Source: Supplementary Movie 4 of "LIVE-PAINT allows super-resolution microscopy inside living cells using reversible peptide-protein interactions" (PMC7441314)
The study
The authors develop LIVE-PAINT, a labelling method for living budding yeast (Saccharomyces cerevisiae). The protein of interest carries only a short peptide; a partner that binds this peptide reversibly is fused to a fluorescent protein. They test it on several proteins.

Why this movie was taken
It is part of a test of single-particle tracking on cofilin (Cof1p), an actin-severing protein that is hard to tag directly. Cof1p has the peptide SYNZIP18 at its C-terminus; the label is presumably SYNZIP17-mNeonGreen, as elsewhere in the paper. Grey signal is this fluorescence, excited at 488 nm in TIRF (about 200 nm from the coverslip) and diffraction-limited, not super-resolved. It is a single cropped panel. The red circle appears to mark one detected Cof1p cluster and the red line its computed track; both are overlays. Raw exposure was 50 ms per frame; a clock in seconds is printed. The scale bar is probably 1 µm, as in the matching figure.

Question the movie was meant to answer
Can one Cof1p cluster be followed in a live cell, for how long, and what does its position do over time?

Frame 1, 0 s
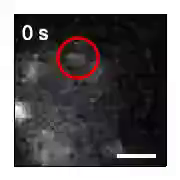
Cofilin (Cof1p) binds ageing, ADP-loaded actin filaments and severs them, so the cell can recycle subunits into new filaments. In budding yeast, other work places it mainly in cortical actin patches, the branched networks that drive endocytosis. There it typically arrives after actin has begun to assemble and helps dismantle the network as the vesicle moves inward. Here Cof1p carries only the small SYNZIP18 peptide, and a separate fluorescent partner, presumably SYNZIP17-mNeonGreen, binds it reversibly. A spot therefore reports where many labelled Cof1p molecules gather, while individual labels can exchange. The experiment asks whether one such gathering can be followed, and whether it stays put or travels.

At the start, the tracked cluster is weak, only slightly above its surroundings, and lies near the border between the cell's dim haze and the dark area outside, which fits a cortical patch. It may be recruiting its first cofilin, or sit partly beyond the TIRF layer; one frame cannot decide. A much brighter cluster elsewhere in the cell suggests that patches hold different amounts of labelled Cof1p, probably because they are at different stages. The haze is probably unbound label plus soluble Cof1p. No track exists yet, so motion is unknown.

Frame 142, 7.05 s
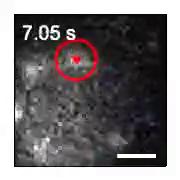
The tracked Cof1p cluster stays anchored for the whole 7 s. Its accumulated track is still a compact knot only about 0.2 µm across, with no net direction. A freely diffusing particle would probably have wandered much further, so the cofilin is presumably bound to a held structure. A cortical actin patch still tethered to its endocytic site fits best. The signal persists without obvious fading, so this patch has neither disassembled nor clearly carried its cofilin out of the TIRF layer.

The cluster stands out better than at 0 s, which may mean more Cof1p is loading onto ageing filaments. However, the cytoplasmic haze brightens too, possibly through display rescaling, and the track hides the cluster's centre, so recruitment is unproven. The brighter cluster at the crop's edge shrinks and weakens after about 2.4 s. It may be losing cofilin as its actin disassembles, moving inward, or slipping out of the crop.

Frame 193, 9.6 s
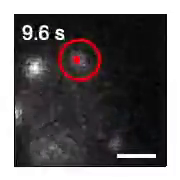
A neighbouring site about 1 µm from the tracked patch gathers labelled Cof1p. It goes from a diffuse, flickering patch to a compact cluster, with the clearest gain after 8.7 s. It brightens while the cytoplasmic haze dims, so the gain is unlikely to come from display scaling alone. A young cortical patch whose filaments are ageing and recruiting cofilin would probably look like this, though a structure settling into the TIRF layer could too.

The tracked cluster remains anchored, and its track is still a knot of about 0.2 µm after 9.6 s. Its marker shifts by roughly 0.1 µm and back, consistent with localisation error on a dim spot or slight jiggling of a tethered patch. It looks fainter now, but so does the haze, so cofilin loss is unproven. This shared dimming weakens the earlier suggestion of recruitment here. Nearby patches seem to load cofilin independently, not in step.

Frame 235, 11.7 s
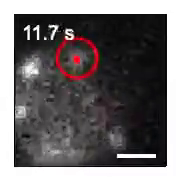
The tracked Cof1p cluster is still held in place at 11.7 s, and its track has not grown beyond a knot of about 0.2 µm. The marker moves around this knot by about 0.1 µm without drifting, so the cofilin probably remains bound to a tethered actin patch. In other work, cofilin stays on a wild-type yeast patch for about 20 s on average (21.5 ± 8.9 s, PMC5014199), so this persistence fits one patch, though a cluster this dim could also be a steadier structure. Its glow weakens and recovers with the cytoplasmic haze, so neither loading nor loss is shown.

The neighbouring patch has stopped gaining and stays bright and compact. Its cofilin binding and release may now roughly balance. It sits about 0.1 µm from its earlier position at the end, too little and too late to call inward movement.

The cluster at the crop's edge flickers but is still there, which weakens the earlier idea that it was disassembling.

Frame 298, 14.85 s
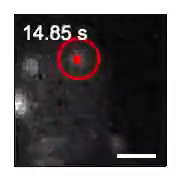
The tracked Cof1p cluster remains tethered through 14.85 s. Its track is still a knot of about 0.2 µm, and the faint glow around it survives while the cytoplasm dims. About 15 s in one place favours a held cortical structure and is within the normal range for cofilin on a single patch, so neither an unusually slow patch nor a special stable site is needed yet.

The cluster at the crop's edge now changes most. It is weak at 12.15 s, bright by 12.75 s, and finally outshines the neighbouring patch, reversing their order at 11.7 s. Because the haze and other clusters dim together at the end, the display may be rescaled to the brightest spot, but rescaling cannot reverse that order. This cluster is probably recruiting cofilin, or moving further into the crop or TIRF layer; its late shift of about 0.2 µm along the crop's edge keeps movement plausible.

The neighbouring patch flickers, then ends fainter, perhaps beginning to lose cofilin, though one last dim frame cannot prove disassembly.

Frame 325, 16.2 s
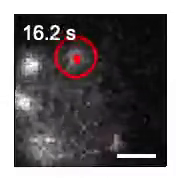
The tracked Cof1p cluster is still tethered at 16.2 s. Its track remains a knot of about 0.2 µm, and its marker only jitters around it by less than 0.1 µm. Its glow strengthens at the end, but the cytoplasmic haze rises too, so new cofilin loading is not shown.

The neighbouring patch stays faint until 15.45 s, then brightens through 16.2 s, so the earlier suggestion that it was beginning to lose cofilin now looks wrong. The edge cluster, clearly dominant until 15.75 s, weakens relative to it until the two are similar. Display rescaling cannot change that ratio, so the sites vary independently.

A patch's single round of actin assembly and disassembly should not reverse this often within seconds. Small movements through the TIRF layer, or fluctuations among a few reversibly bound labels, are therefore probably contributing alongside any real cofilin turnover. The edge cluster also sits about 0.1 µm further inside the crop, supporting some movement there.

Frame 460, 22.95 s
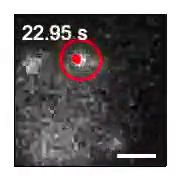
The tracked site gains Cof1p abruptly. Its glow rises only slightly against the haze after about 18 s, then roughly doubles between 20.1 and 21 s and comes to rival or exceed the neighbouring patch, a change of order display rescaling cannot produce. Filaments ageing there would expose more cofilin-binding sites, but a rise in under a second is steep for loading alone. A structure dropping into the TIRF layer, or a new cofilin-bearing patch arriving at the same site, would fit as well. The 20 s of dim signal beforehand is about one normal patch lifetime, so the bright signal could be its successor.

The cluster also becomes more mobile. It sits about 0.1 µm toward the neighbour at 21.75 s, then about 0.1 µm to the other side at 22.95 s. The glow shifts with the marker, and a brighter spot should be located more precisely, so this is probably real motion on a loosening tether, not yet directed travel.

Meanwhile the edge cluster sinks into the haze by 19.65 s, which fits cofilin leaving as actin disassembles, or inward movement. The neighbour also looks dimmer after 20 s, but it keeps its brightness relative to the haze, so the display has probably rescaled to the tracked cluster and no loss there is shown.

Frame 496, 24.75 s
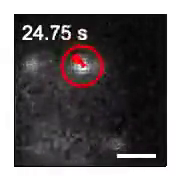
The tracked Cof1p cluster now leaves the spot where it sat for over 20 s, extending its earlier loosening into a net displacement. It steps out by 23.25 s, slips partly back, then moves on from 23.85 s, ending about 0.15 µm from its 22.95 s position and about 0.25 µm from the old knot. Its glow moves with the marker, so the structure itself is probably shifting. In other work, yeast patches stay nearly still and then move inward as actin drives the vesicle off the membrane, with cofilin aboard. This could be the start of that switch, but the path runs roughly along the cell border rather than clearly inward, so sliding along the cortex is also possible.

The cluster also gains Cof1p signal relative to the haze and the neighbouring patch, whatever the display scaling. That fits continued cofilin loading, or movement deeper into the TIRF layer. The neighbour flares at 24.15 s, then ends faint, so its loss remains uncertain.

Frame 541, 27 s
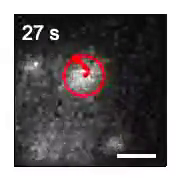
The tracked Cof1p cluster now travels rather than jiggles, and its path turns toward the cell interior. It barely moves until 25.05 s, slides about 0.2 µm along the cell border by 25.95 s, then curves inward, ending nearly 0.5 µm from its original knot. The later inward turn makes patch internalisation more plausible than it was at 24.75 s. In other work, actin drives the vesicle off the membrane and cofilin-bearing patches follow it in. Wandering along the cortex is not excluded, because TIRF shows only the sideways part of the motion.

Its glow is compact and brightest near 25.5 s, then broadens, and by 27 s it is wide and less peaked while the haze looks brighter, probably through display rescaling. The loading seen earlier has therefore probably ended. The cluster may be leaving focus as it moves in, or its network may be loosening as cofilin severs filaments.

The neighbouring patch only flickers, so its loss remains unproven.

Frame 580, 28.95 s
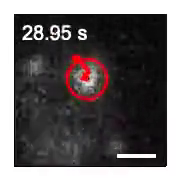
The tracked Cof1p cluster slows after its run but does not stop. It covers only about 0.15 µm between 27 and 28.95 s, less than 0.1 µm/s, first a little further inward and then along the cell border again, ending nearly 0.6 µm from its starting site. The structure carrying the cofilin has probably met new resistance from cortex or neighbouring actin, or its drive has weakened. Motion straight inward would also look like slowing in TIRF, but should dim the spot.

Instead the cluster stays bright and pulls in from its broad 27 s glow, standing out clearly against the haze and the neighbouring patch by 28.95 s. My suggestion of a loosening network or loss of focus at 27 s therefore looks wrong. Cofilin is still held together about 8 s after the site brightened, so severing has not yet visibly dismantled it. In other work, internalised patches are seen only briefly inside the cell before they disappear (PMC5014199), so this persistence makes sliding along the cortex a stronger alternative.

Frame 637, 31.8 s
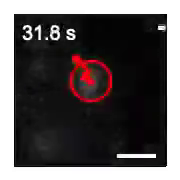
The tracked Cof1p cluster comes nearly to rest. It creeps only about 0.1 µm further along the cell border, at roughly 0.04 µm/s, and ends about 0.7 µm from its original knot. The earlier inward turn has not continued, so a structure sliding and re-tethering along the cortex now fits better than vesicle internalisation, although TIRF cannot show small inward steps.

The cluster stays bright and compact through 31.35 s, about 11 s after its abrupt brightening, so cofilin has not visibly dismantled its actin. That is still within a normal patch lifetime, and continued exchange of cofilin and label probably helps to maintain the signal. The neighbouring patch brightens at 30.45 and 31.35 s, further evidence that it has not disassembled.

The collapse in brightness at 31.8 s is probably not cofilin loss: cluster, neighbour and haze darken together as an extremely bright block, too small and sharp for a diffraction-limited patch, apparently resets the display scale. The cluster still stands out faintly above the haze.

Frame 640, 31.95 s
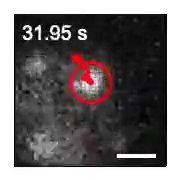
The tracked cluster still holds its cofilin: 0.15 s after the apparent collapse, its Cof1p glow is bright again and clearly above the neighbouring patch. The haze and neighbour return with it and the extremely bright block is gone, which supports display rescaling rather than a real loss and rebinding of cofilin. A broad glow deeper in the cell, about 2 µm from the tracked cluster, is a little stronger for the moment. It has been there since the start, so it is probably a thicker or closer part of the cytoplasm with more soluble label, not a new patch.

The cluster has not moved measurably and still sits about 0.7 µm from its original knot, so it probably remains tethered to cortex or actin. It has now been followed for about 32 s: over 20 s held, a few seconds of travel, then slowing to rest. In other work, cofilin stays on one wild-type patch for 21.5 ± 8.9 s (PMC5014199), so this is long but not yet exceptional. A slow patch, a longer-lived cofilin-bound structure, or successive patches joined into one track all remain possible. Neither disassembly nor internalisation has been shown.

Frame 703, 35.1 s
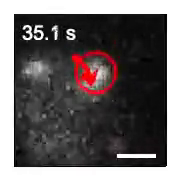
The tracked Cof1p glow starts to switch between two positions about 0.25 µm apart. After holding within about 0.1 µm, its computed centre jumps toward the dark area outside the cell at 33.9 s, back at 34.05 s, out again by 34.2 s, partly back at 34.5 s, and then stays at the outer position through 35.1 s. Each jump happens within about 0.15 s, and the glow is elongated across both positions. One structure sliding on a tether would hardly shuttle like this, so two cofilin-bound sites too close to resolve, alternating in brightness as cofilin or label binds and leaves, probably explain it best. A single mobile cluster flicking between two contacts is still possible. Either way the shift is not inward, so it is no evidence for internalisation.

The neighbouring patch brightens relative to the tracked cluster from 33.45 s, again suggesting independent changes in cofilin or depth. The broad glow deeper in the cell has returned to its usual level by 32.65 s.

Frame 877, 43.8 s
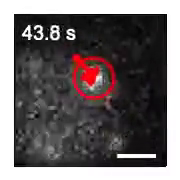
The neighbouring site loses most of its cofilin signal. Still bright at 35.1 s, its compact Cof1p glow is much weaker by 36.6 s and leaves only a diffuse remnant through 43.8 s, even when the haze brightens. Display scaling cannot explain this. Severing and loss of its actin network fits, as does inward movement out of the TIRF layer; the speed fits either.

The tracked cluster keeps the outer of its two positions, about 0.6 µm from its origin, for some 7 s, until about 41.5 s. One brief exception tells against a single compact structure: at 37.95 s the centre drops back about 0.2 µm, and at 38.1 s the glow is stretched over both positions and tracking lapses, before the outer position returns. At 41.7 s the centre steps back about 0.15 µm along the border, and it is held near there at 43.8 s. Two unresolved cofilin sites trading brightness, or one loosely tethered structure changing contacts, would both give this. The glow has stayed bright for over 20 s since it rose, so cofilin is kept there by a persistent structure or by successive patches.

A faint gathering nearly 2 µm away along the cell border is still visible, as it has been since the first frames, so cofilin can stay at one site in this cell for over 40 s.

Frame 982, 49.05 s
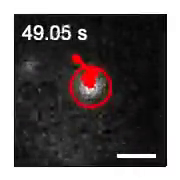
The tracked Cof1p cluster slips slowly to a new holding position. It moves about 0.1 µm by 44.7 s, creeps a similar distance inward by 47.25 s, then shifts about 0.1 µm along the border, ending about 0.8 µm from its origin at 49.05 s. The glow follows the marker, so the structure itself, or the balance between unresolved patches, has shifted. The motion is slow and stops. That fits a loosely tethered cofilin-bound structure being dragged or re-caught better than actin-driven internalisation.

The cluster stays bright almost 30 s after its glow rose, and stands out more as the haze dims. Cofilin therefore keeps occupying it, probably with fresh labels replacing bleached or released ones.

The neighbouring site, about 1.5 µm away, gathers Cof1p again from about 45.5 s. It is compact by 47.25 s and fainter by 49.05 s, and lies within roughly 0.15 µm of the patch that faded after 35.1 s. Its earlier loss was therefore not final: a second patch probably formed at or beside the same place, or the same structure returned to the TIRF layer. The faint gathering nearly 2 µm away fades from about 45 s after more than 40 s, so cofilin leaves there independently.

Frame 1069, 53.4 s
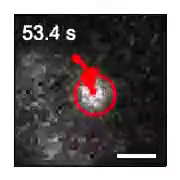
The tracked Cof1p cluster makes one more small advance along the cell border and is then held. It moves about 0.1 µm by 49.8 s and stays about 0.9 µm from its origin through 53.4 s, varying by less than about 0.1 µm from frame to frame. A cofilin-bound structure slipping between cortical or actin contacts remains more plausible than internalisation, because there is no clear inward turn, though successive unresolved patches could still produce this track.

Its Cof1p signal is strongest against the haze near 49 to 51 s, about 30 s after it rose, and then begins to slip: by 53.4 s the cluster stands out less while the haze rises. A start of cofilin or label loss is plausible, but a shift in depth would look the same.

The renewed gathering at the neighbouring site spreads and fades into the haze by about 51.9 s. Lasting only about 6 s, it may be a short-lived patch that lost its cofilin or left the TIRF layer.

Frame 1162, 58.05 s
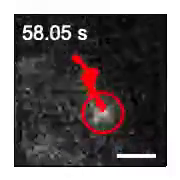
The tracked Cof1p cluster first loses part of its signal and then starts a second fast run. Between about 51 and 55 s its glow falls by roughly 40% relative to the haze, then levels off. That fits loss of some actin and cofilin, or a shift in depth; lost filaments might also have weakened its hold. The cluster stays about 1 µm from its origin through 56.55 s, then covers roughly 0.5 µm by 58.05 s, ending about 1.5 µm away. The path follows the cell border away from the origin, so release from a cortical or actin contact and sliding along the cortex remain more likely than plain inward internalisation. The average speed, about 0.3 µm/s, is at the low end of reported actin-cable growth (0.3 to about 1 µm/s, PMC4480850). In other work, endocytic vesicles ride along with moving cables (PMC4775215), so a cable could be pulling the structure, though none is visible here.

The advance passes through intermediate positions: at 57.3 s the glow is broad and lies between the old and new sites, and by 58.05 s the old site is dark. That favours one moving structure over a jump between separate patches, without excluding unresolved ones.

The extra dimness at 58.05 s is shared by the haze, so it shows no further loss.

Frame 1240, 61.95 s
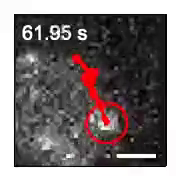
The tracked Cof1p cluster finishes its second fast run and is caught again. It covers almost another 0.2 µm by 58.65 s, at about the same 0.3 µm/s, stays within less than 0.1 µm through 60.6 s, then creeps about 0.1 µm further by 61.95 s, ending about 1.8 µm from its origin. The whole stretch follows the cell border, so this repeated run-and-hold fits a cofilin-bound structure released from one cortical or actin contact and held by the next. A brief pull by a moving actin cable remains a guess, and nothing here suggests a vesicle moving inward.

The glow is bright again by 58.65 s, so the dimness at 58.05 s was not lasting cofilin loss. From 61.35 s, however, the cytoplasmic haze rises relative to the cluster, and by 61.95 s other spots rival it. The cluster may be losing Cof1p or bleached label, or leaving the TIRF layer, but so short a change could still be flicker.

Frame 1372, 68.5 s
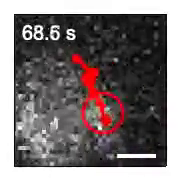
The tracked site now probably loses its remaining cofilin. The drop in its Cof1p glow against the cytoplasmic haze seen by 61.95 s persists through 63 and 64.2 s, so it was not flicker. The glow then weakens further from about 65 s, and by 68.5 s it is broad and weak beside a haze that rivals it. Display rescaling cannot change that ratio. Tracking itself begins to lapse, with no cluster marked at 65.85, 66.45, 66.75 and 67.2 s, as expected for a spot near the detection limit. Severing and loss of the actin that holds cofilin would fit, almost 50 s after the glow rose. Drift out of the TIRF layer would fit equally well. Bleaching adds to it, but probably is not the whole cause, because label exchange had kept the cluster bright under the same light for about 30 s.

The cluster stays held within about 0.1 µm until about 67 s, roughly 1.8 µm from its origin, then lies about 0.1 µm back along its own path. The last frame alone puts it about 0.3 µm back, but in so dim and diffuse a spot the haze may bias the computed centre, so recoil on a tether is not established. It has at least stopped advancing.

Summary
Cofilin (Cof1p) binds ageing actin filaments and severs them. A reversible label on its SYNZIP18 peptide shows where many Cof1p molecules gather. Here one gathering near the cell border, probably on cortical actin, stayed within about 0.2 µm for over 20 s. Its Cof1p signal roughly doubled between 20.1 and 21 s, through recruitment, arrival of a new patch, or movement deeper into the TIRF layer. From about 22.8 s the cluster moved, fastest near 25 to 26 s, then slowed to rest about 0.7 µm away by 32 s. From 33.9 s its centre flipped between two positions about 0.25 µm apart, suggesting two unresolved cofilin sites. It crept onward from 44 s, lost roughly 40% of its signal between 51 and 55 s, ran again at about 0.3 µm/s from 56.55 to 58.65 s, and reached about 1.8 µm from its origin. It faded further after 61 s and tracking became intermittent from 65.85 s. Cofilin loss and defocus both remain possible; bleaching alone is unlikely. Other Cof1p gatherings rose and faded independently, one of them twice at nearly the same place. Holding and sliding along the cortex fits better than one complete internalisation.

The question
The movie answers this partly. A Cof1p cluster can be followed almost continuously for about 65 s, nominally 68.5 s, with a lapse at 38.1 s and several after 65.85 s. Its position is held (0 and 16.2 s), advances and slows (28.95 s), creeps onward (49.05 s), then runs to a last hold (58.05 and 61.95 s); a slip back of about 0.1 µm near the end is uncertain. The glow passing through intermediate positions, especially at 57.3 and 58.05 s, supports real motion. Identity is less secure: the early signal is dim, the 34 to 38 s glow switches between two positions, and the last glow is broad and weak. Successive or neighbouring patches could have been joined into one track. Distances assume a 1 µm scale bar, and TIRF hides depth. In the wide-field Supplementary Movie 3, a cluster whose track and brightening match this one falls to about a fifth of its signal from 51 s to the end, while its cell's haze falls by only about a seventh. No actin or endocytic marker shows what carried the cofilin.

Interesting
1. The cluster alternates between holding and running along the border. It may slip between cortical tethers or be pulled briefly by actin cables, whose reported growth speeds (0.3 to about 1 µm/s, PMC4480850) include that of the second run. Confidence: moderate for the motion, low for the cause. Image Cof1p with Abp1 and a cable marker such as Abp140, then repeat in formin mutants or with latrunculin A.

2. The tracked site keeps a bright Cof1p signal for about 30 s after it rises and a visible one for over 40 s, after 20 s of dim signal, compared with 21.5 ± 8.9 s for cofilin on a typical patch (PMC5014199). It could be a persistent actin structure, repeated or paired patches, or slowed turnover caused by the tag. The switching at 34 to 38 s favours more than one site. Confidence: moderate. Compare patch lifetimes using Abp1 and Sla1 in tagged and untagged cells, and photobleach the spot to measure exchange.

3. The first departure follows a sudden brightening by about 2 s, whereas the second run follows a partial loss of signal. Cofilin might loosen a tether by severing filaments, or both changes might reflect movement in depth. Confidence: low, because these are single events of opposite sign. Measure many tracks at raw intensity with alternating TIRF and epifluorescence, including a severing-defective *cof1* allele.

